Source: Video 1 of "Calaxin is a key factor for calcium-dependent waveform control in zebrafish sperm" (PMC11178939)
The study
Calaxin is a calcium-binding protein associated with outer arm dynein, a motor complex of motile cilia. The authors compare wild-type zebrafish, calaxin−/− mutants, and mutants given either normal Calaxin or E130A-Calaxin, a version with one substitution in a calcium-binding domain, intended to remove calcium binding. They examine sperm flagella and the cilia of Kupffer's vesicle (KV), the left–right organizer of the embryo.

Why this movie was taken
It shows KV cilia in live embryos at the 8–10 somite stage, mounted in agarose. Bright-field, 100x objective, high-speed camera at 1,000 fps; no fluorescent marker. Five panels, each a separate recording. Top: WT (left), calaxin−/− (middle and right). Bottom: calaxin−/− injected at the one-cell stage with 10 pg calaxin WT mRNA (left) or E130A mRNA (right). Arrowheads, and an asterisk in the top right panel, mark individual cilia of interest. The printed clock runs from 0.00 to 0.29 s over 300 frames. Scale bar 10 µm.

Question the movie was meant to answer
How do the marked cilia move in each panel, and do the type and rate of movement differ with genotype or injected mRNA?

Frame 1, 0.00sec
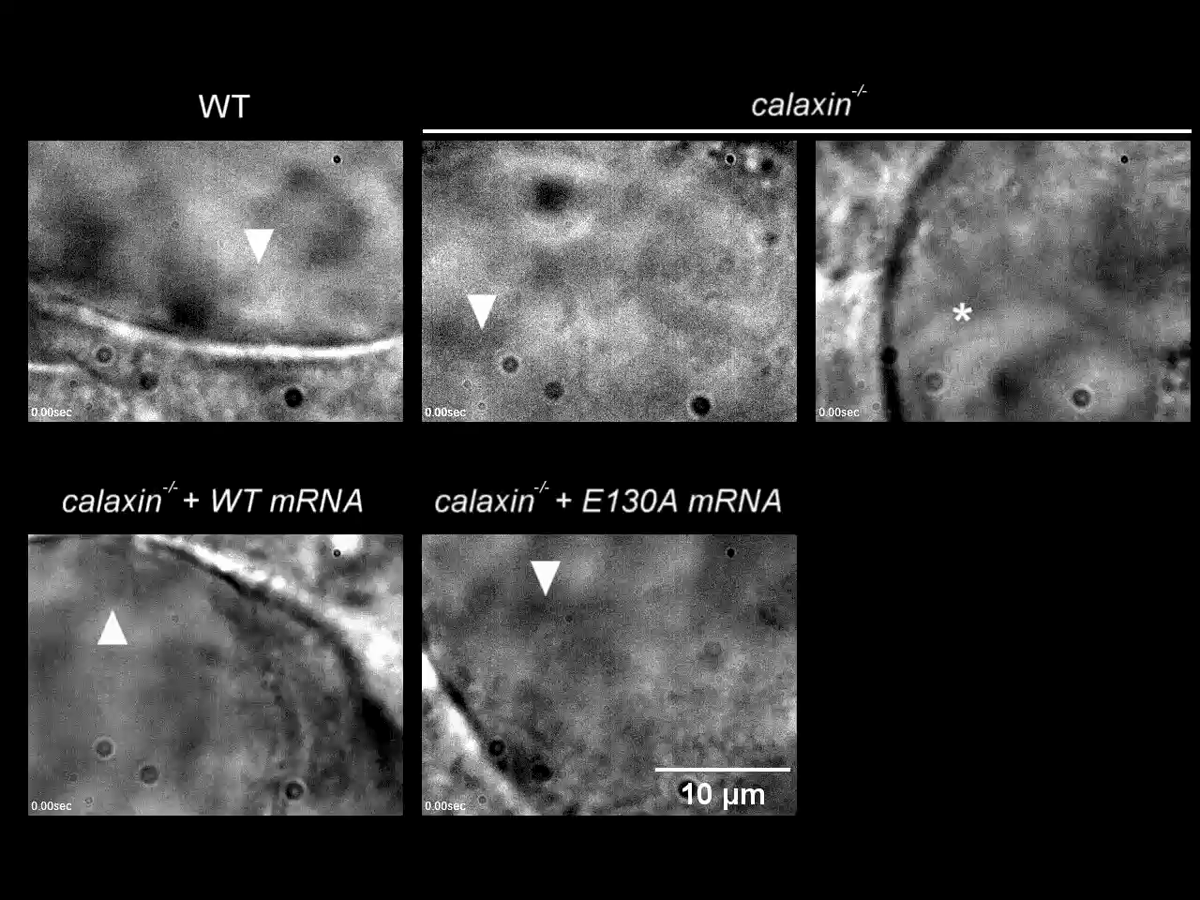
Kupffer's vesicle is a fluid-filled sac lined by epithelial cells, most of which carry a single motile cilium a few micrometres long. From other work, these cilia rotate at tens of beats per second, and their tilt and uneven distribution turn that rotation into a directional flow that biases left–right patterning. Dyneins slide neighbouring doublet microtubules to bend the cilium; outer arm dynein supplies much of the power and strongly influences beat rate. Calaxin associates with that motor and binds calcium, so its loss could slow, distort or stop rotation. The injected mRNAs ask whether mutant cells that make Calaxin again recover normal beating, and whether E130A-Calaxin can substitute despite its altered calcium-binding domain.

At this instant the vesicles are intact at the edges we can see: a sharp cell–lumen border crosses every panel except the middle mutant, where the field shows no clear wall. The marked cilia lie on the lumen side of those borders, but without a label they barely stand out from the fluid. One millisecond-scale snapshot cannot separate a rotating cilium from a still one, so no genotype difference can be read yet. The specks repeated at matching positions across panels belong to the optics, so they cannot report flow.

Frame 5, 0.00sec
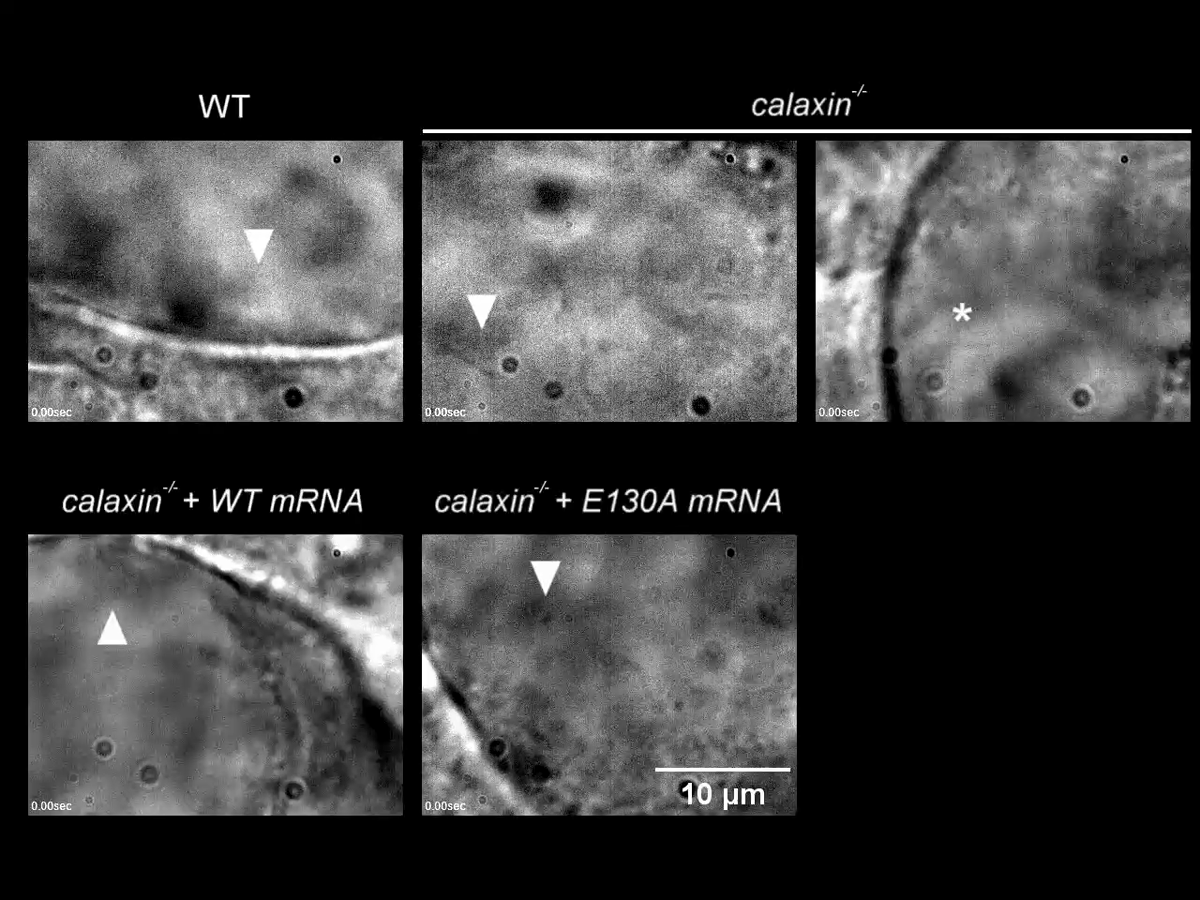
Dyneins are already bending the marked cilia within the first 4 ms, although each shaft is barely darker than the grain. In the middle mutant a line about 4 to 5 µm long lies below the arrowhead and straightens as it slants away. Below the asterisk in the other mutant, a nearly straight shaft moves half a micrometre or more away from the mark and flattens. With WT mRNA, the arched shaft springing from the epithelium folds toward its base, and with E130A a compact segment slides roughly a micrometre toward the arrowhead. The wild-type shaft is the faintest, a curved line that seems to be swinging across.

Walls and blurred bodies shift by no more than about a tenth of a micrometre, so embryo drift cannot explain these movements. Dynein activity therefore does not require Calaxin in these two mutant cilia. The span is still far shorter than a beat: wild-type averages of about 34 and 42 per second are reported elsewhere (PMC5383854), or 24 to 29 ms per turn. Rate, rotation and rescue cannot be judged yet.

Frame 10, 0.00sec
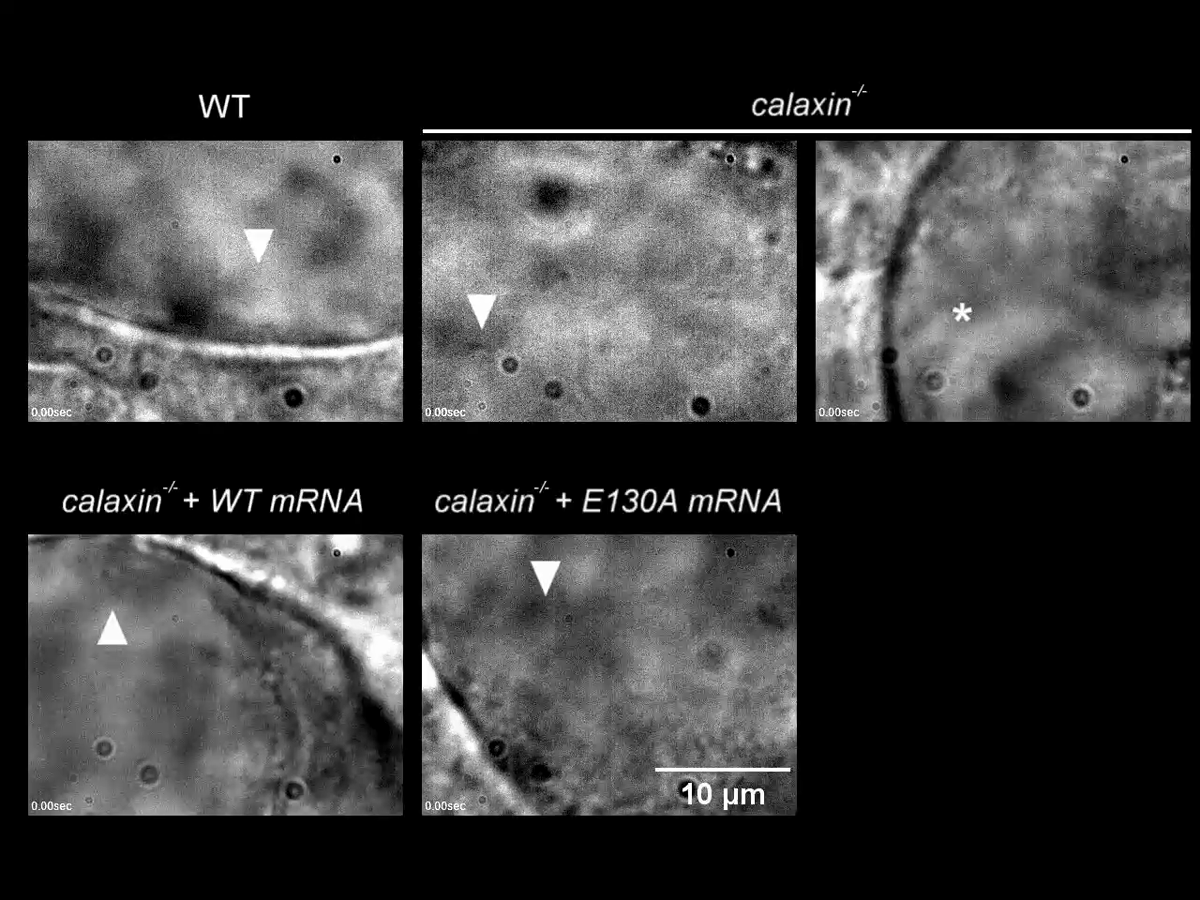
The marked cilium in the middle *calaxin*−/− panel is sweeping through part of a stroke, so its dyneins bend the axoneme without Calaxin. Its shaft swings from slanting away from the arrowhead to lying flat, then begins to tilt the other way, in about 5 ms. The power could come from remaining outer arm dynein, inner arm dyneins, or both; the movie cannot tell them apart.

The asterisked mutant cilium is moving too. Its shaft travels farther from the mark, tilts and looks shorter, as if bending partly out of focus, so it is not immotile.

The other marked cilia also change phase. The wild-type shaft becomes a curved line rising from near the epithelium, then shortens toward its base. With WT mRNA the bent shaft collapses to a compact dot, and with E130A a compact segment stretches into a faint line. Such changes of apparent length suggest shafts turning toward and away from the viewer, as rotation would produce. The interval is still shorter than one expected beat, so neither rate nor rescue can be compared.

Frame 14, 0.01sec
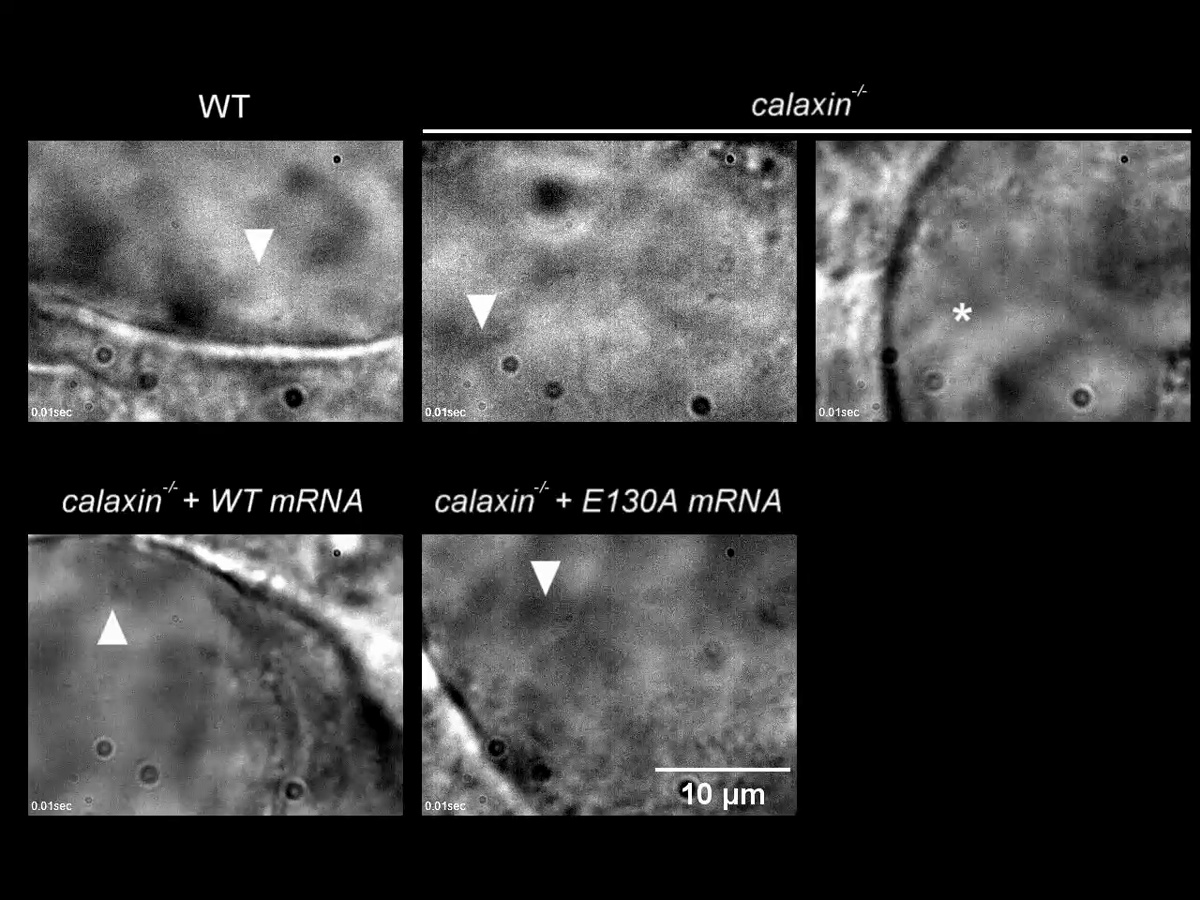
The wild-type cilium is swinging its shaft toward the viewer, as expected part-way round a rotation. It shortens to a compact dark dot close to the epithelium, and the dot then starts up the opposite side of its path. The WT-mRNA cilium does something similar: its dot extends away from the epithelium as a short streak toward the arrowhead. The E130A cilium draws out again into a short curve. Active sweeping is thus present in both injected vesicles, although matching rates cannot yet be shown.

In the middle mutant, the marked shaft tilts up past the horizontal and starts to bow, so it is entering its return by a different shape from the one it came in with. That favours a looping path over a simple back-and-forth stroke.

At the asterisk the shaft is tilted and slows near the far end of its swing, about 1.5 µm from where it began. The pause may be an ordinary turning point or the first sign of poor coordination; 14 ms is too short to decide.

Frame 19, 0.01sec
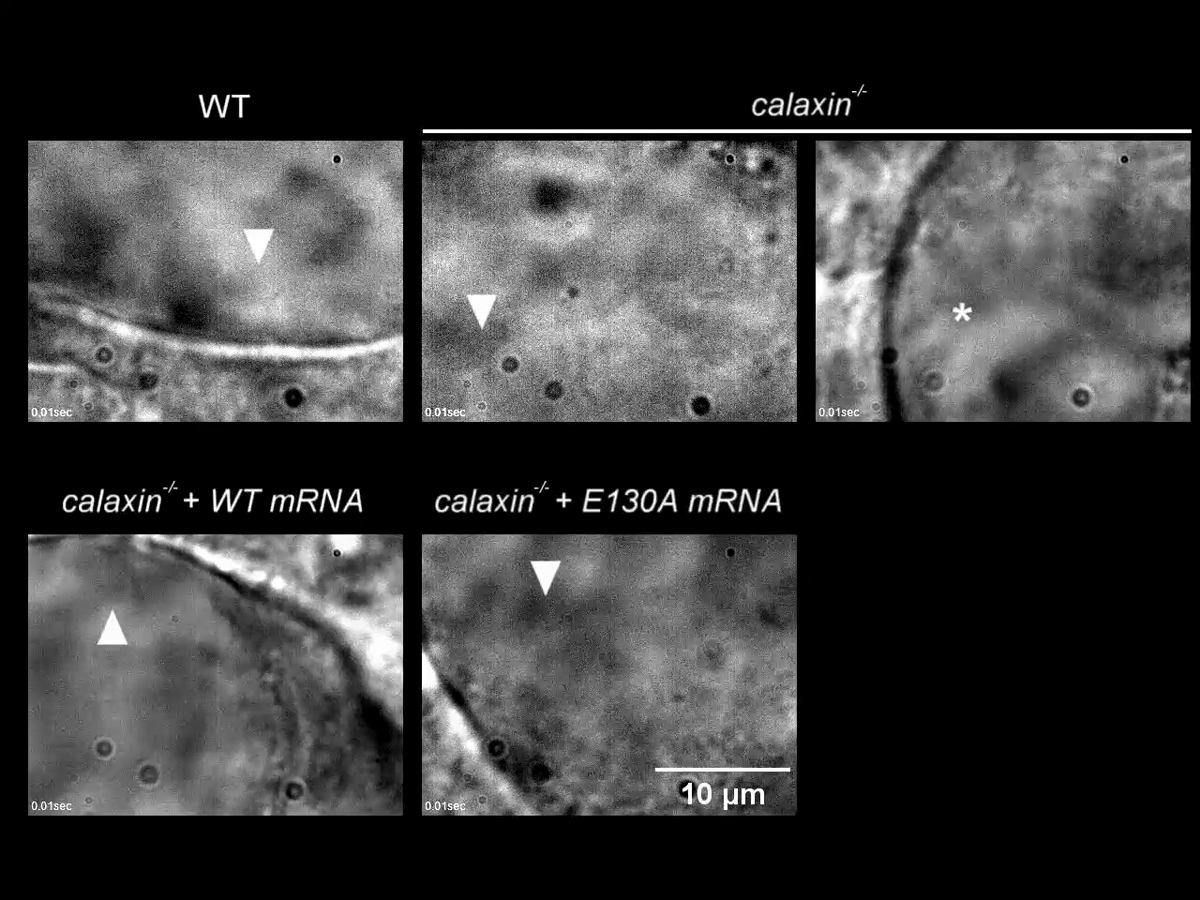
The wild-type and both rescue cilia are closing their first full turn. The wild-type dot rises away from the epithelium and lengthens into a slanted line much as at the start, after about 19 ms. The WT-mRNA shaft is arched from the wall again after about 18 ms, and the E130A segment repeats its early position after about 16 ms. Their motors therefore cycle at roughly 50 to 60 turns per second, so neither injected vesicle is slow on this first turn.

The marked mutant cilium has not finished: its shaft bows and sweeps back toward its starting shape. A second cilium in that vesicle is also beating. Its dark dot, about 7 µm from the arrowhead, strengthens and moves about 1.5 µm in 5 ms, some 300 µm/s, far too fast for slow vesicle flow and about the speed of a ciliary shaft seen nearly end-on.

At the asterisk the shaft leaves its far position and grows faint as it starts back. That cilium is motile, but its rhythm is not yet readable.

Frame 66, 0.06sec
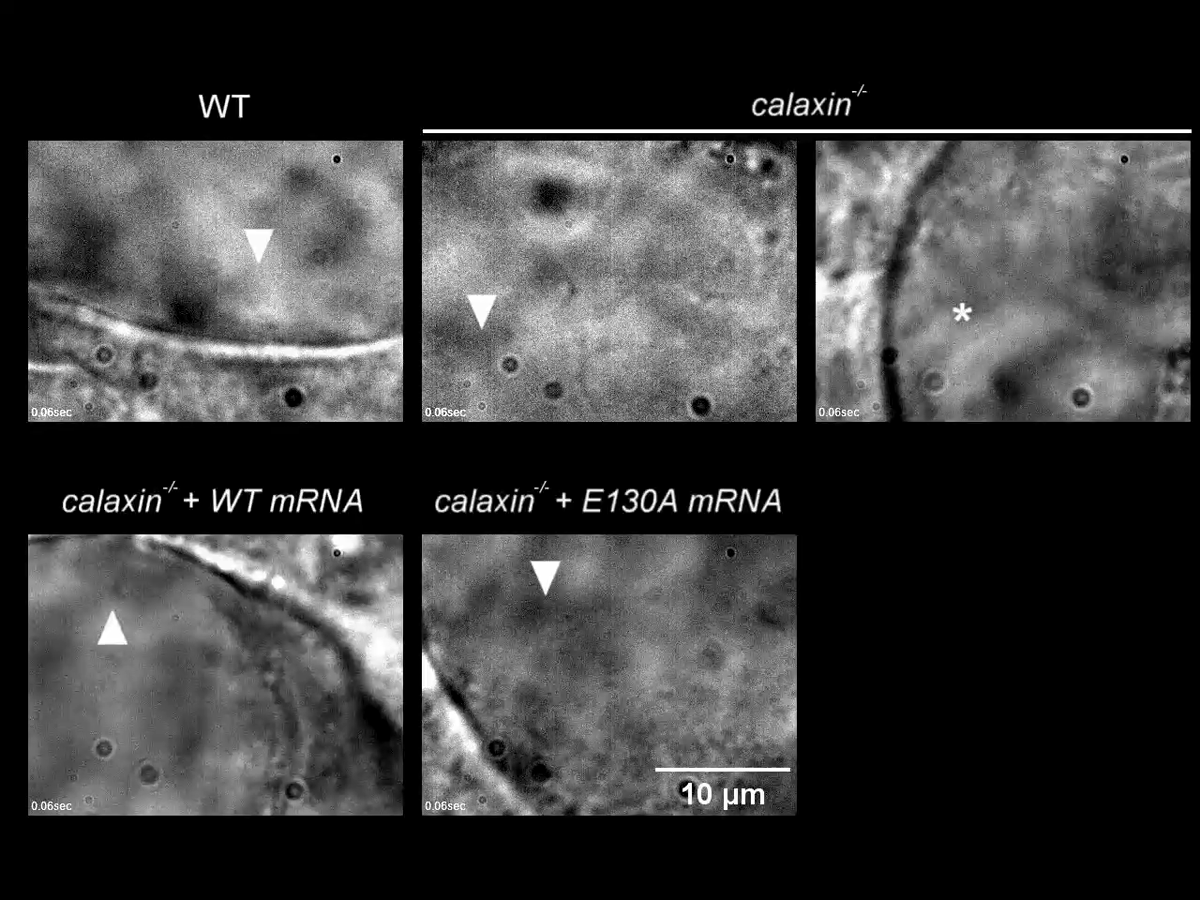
Beat regularity now separates the marked cilia. The wild-type cilium repeats its loop about every 19 ms, the WT-mRNA cilium about every 18 ms and the E130A cilium about every 16 ms, each retracing nearly the same shapes. Their dyneins therefore activate in a repeatable order around the axoneme. The marked cilium in the middle mutant also repeats cleanly, but takes about 23 ms, roughly 43 turns per second. Its slower turning fits weaker outer arm power, although one cilium cannot prove this.

The second cilium there is rotating with less precision. Its dot draws out into a curved shaft and goes round a loop about 3 µm across, but successive turns take about 24 to 32 ms and one near 0.045 s swings more than a micrometre wider.

The asterisked cilium is motile and irregular. It swings toward the mark by about 0.03 s, goes away, hesitates, and returns near 0.063 s, covering 1.4 to 2 µm each time. Loss of Calaxin has left dynein working here, but apparently with poor timing.

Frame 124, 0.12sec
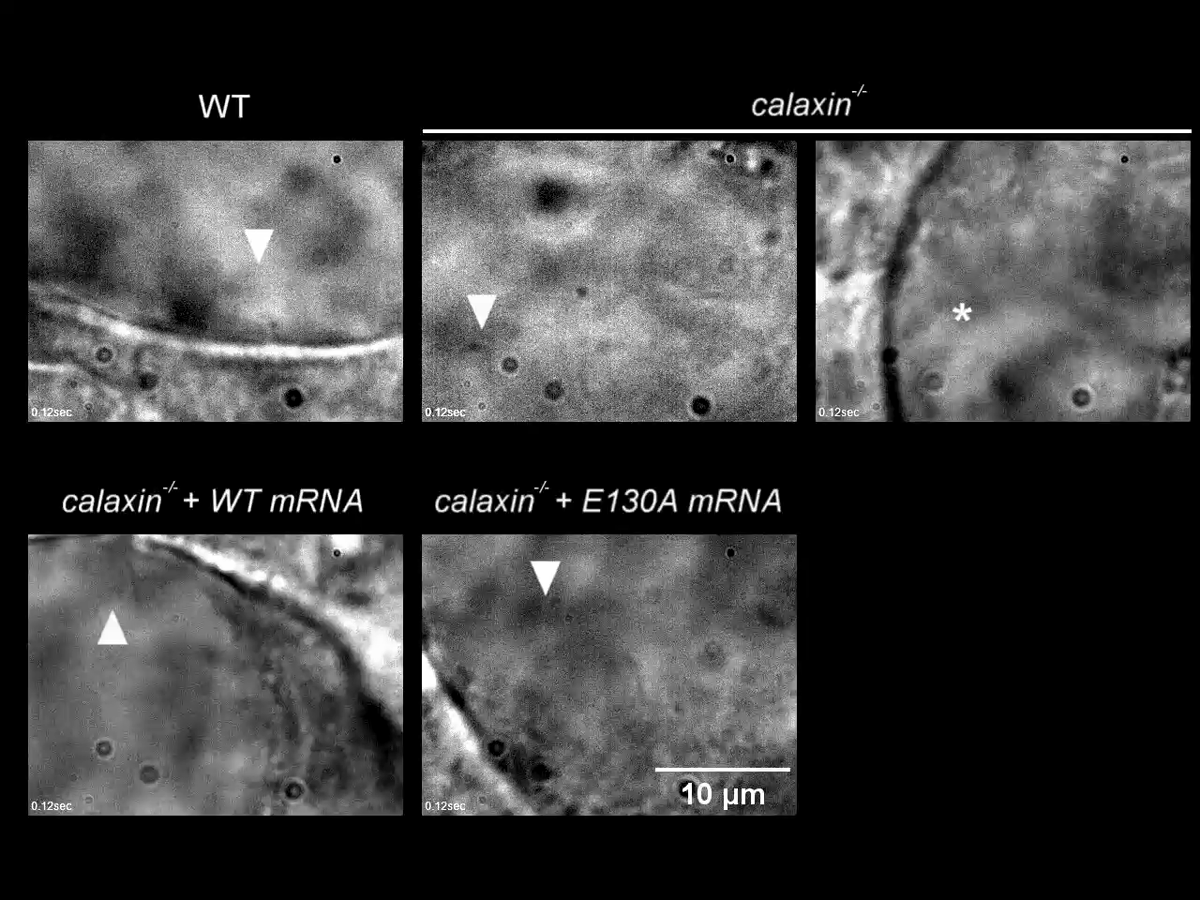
The asterisked cilium still beats without a steady rhythm. It swings away from the mark and back within about 21 ms, then moves off again and stays near its far limit for some 20 ms. Its dyneins evidently bend the shaft but do not switch at a regular interval. A simple shortage of motor power would more likely slow the cycle evenly, so disturbed coordination seems a better guess.

The marked cilium in the middle mutant keeps a near-regular 23 ms cycle, straight in one half and bowed in the other. This closed sequence supports rotation over a planar twitch. Its neighbour also rotates, taking about 23 to 27 ms per turn, close to 40 turns per second. Loss of Calaxin thus affects cilia unevenly, perhaps because the remaining outer arm dynein varies.

With WT mRNA the shaft repeatedly sweeps round an elongated path beside the epithelium at about 56 turns per second, near the wild-type rate of about 53. The E130A cilium turns at about 60. Both injected cilia are faster and steadier than the mutant cilia measured here.

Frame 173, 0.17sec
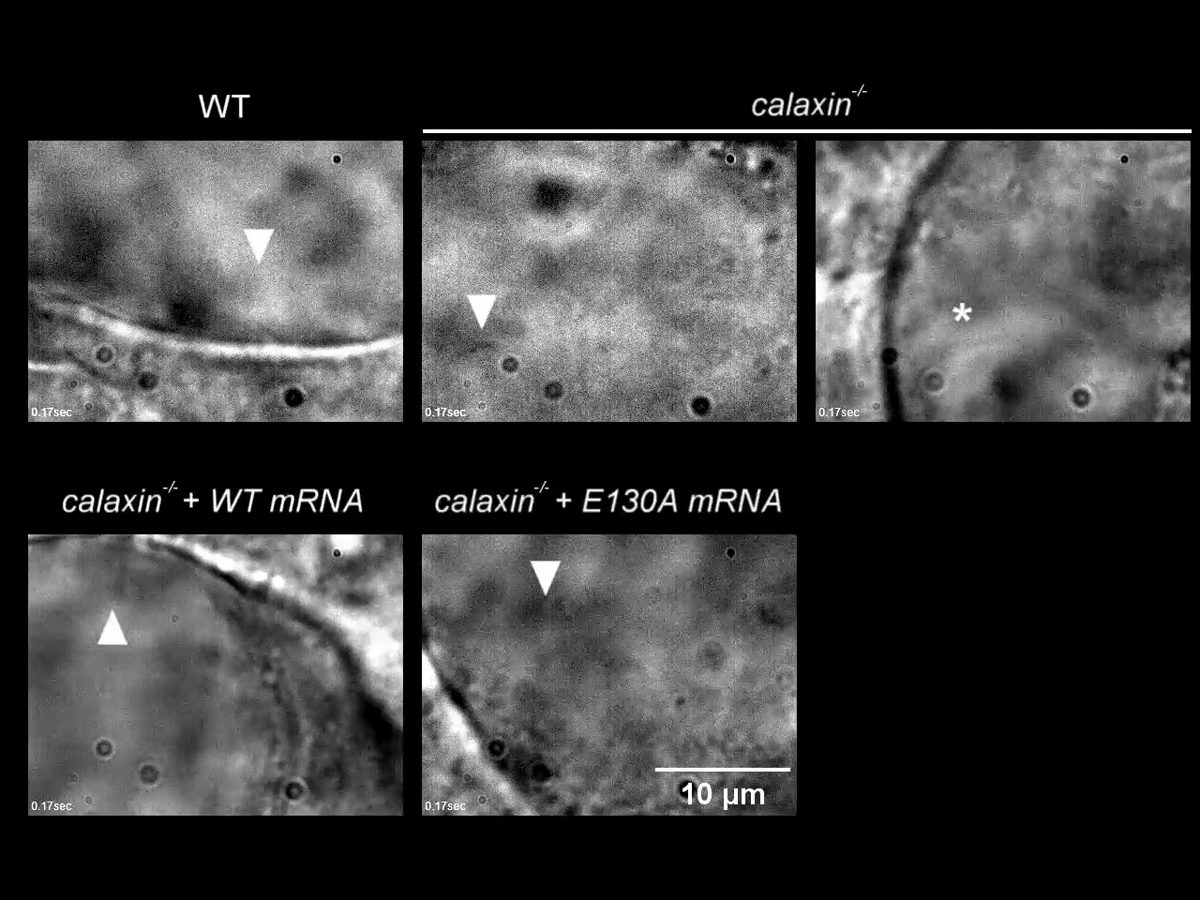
The marked cilium in the middle *calaxin*−/− vesicle is still cycling at 0.17 s, slanting, flattening, tilting and bowing back about every 23 ms. Its shaft can be followed through the whole cycle once the static background is discounted, so its disappearances reflect low contrast more than a stopped stroke. The rate stays near 42 turns per second. Its neighbour keeps rotating at about 23 ms per turn, but its path widens again near 0.17 s, so timing is better conserved than orbit.

The asterisked cilium returns toward its mark near 0.134 s, some 50 ms after the previous approach, makes a smaller retreat, then creeps to mid-path and almost stalls for about 10 ms. Both stroke size and interval now vary, which supports irregular beating.

The wild-type cilium continues near 53 turns per second, with WT mRNA at about 57 and E130A at about 61. Each repeats its shape every turn. In these examples both Calaxin versions therefore accompany fast, orderly rotation, and loss of calcium binding has not visibly slowed it.

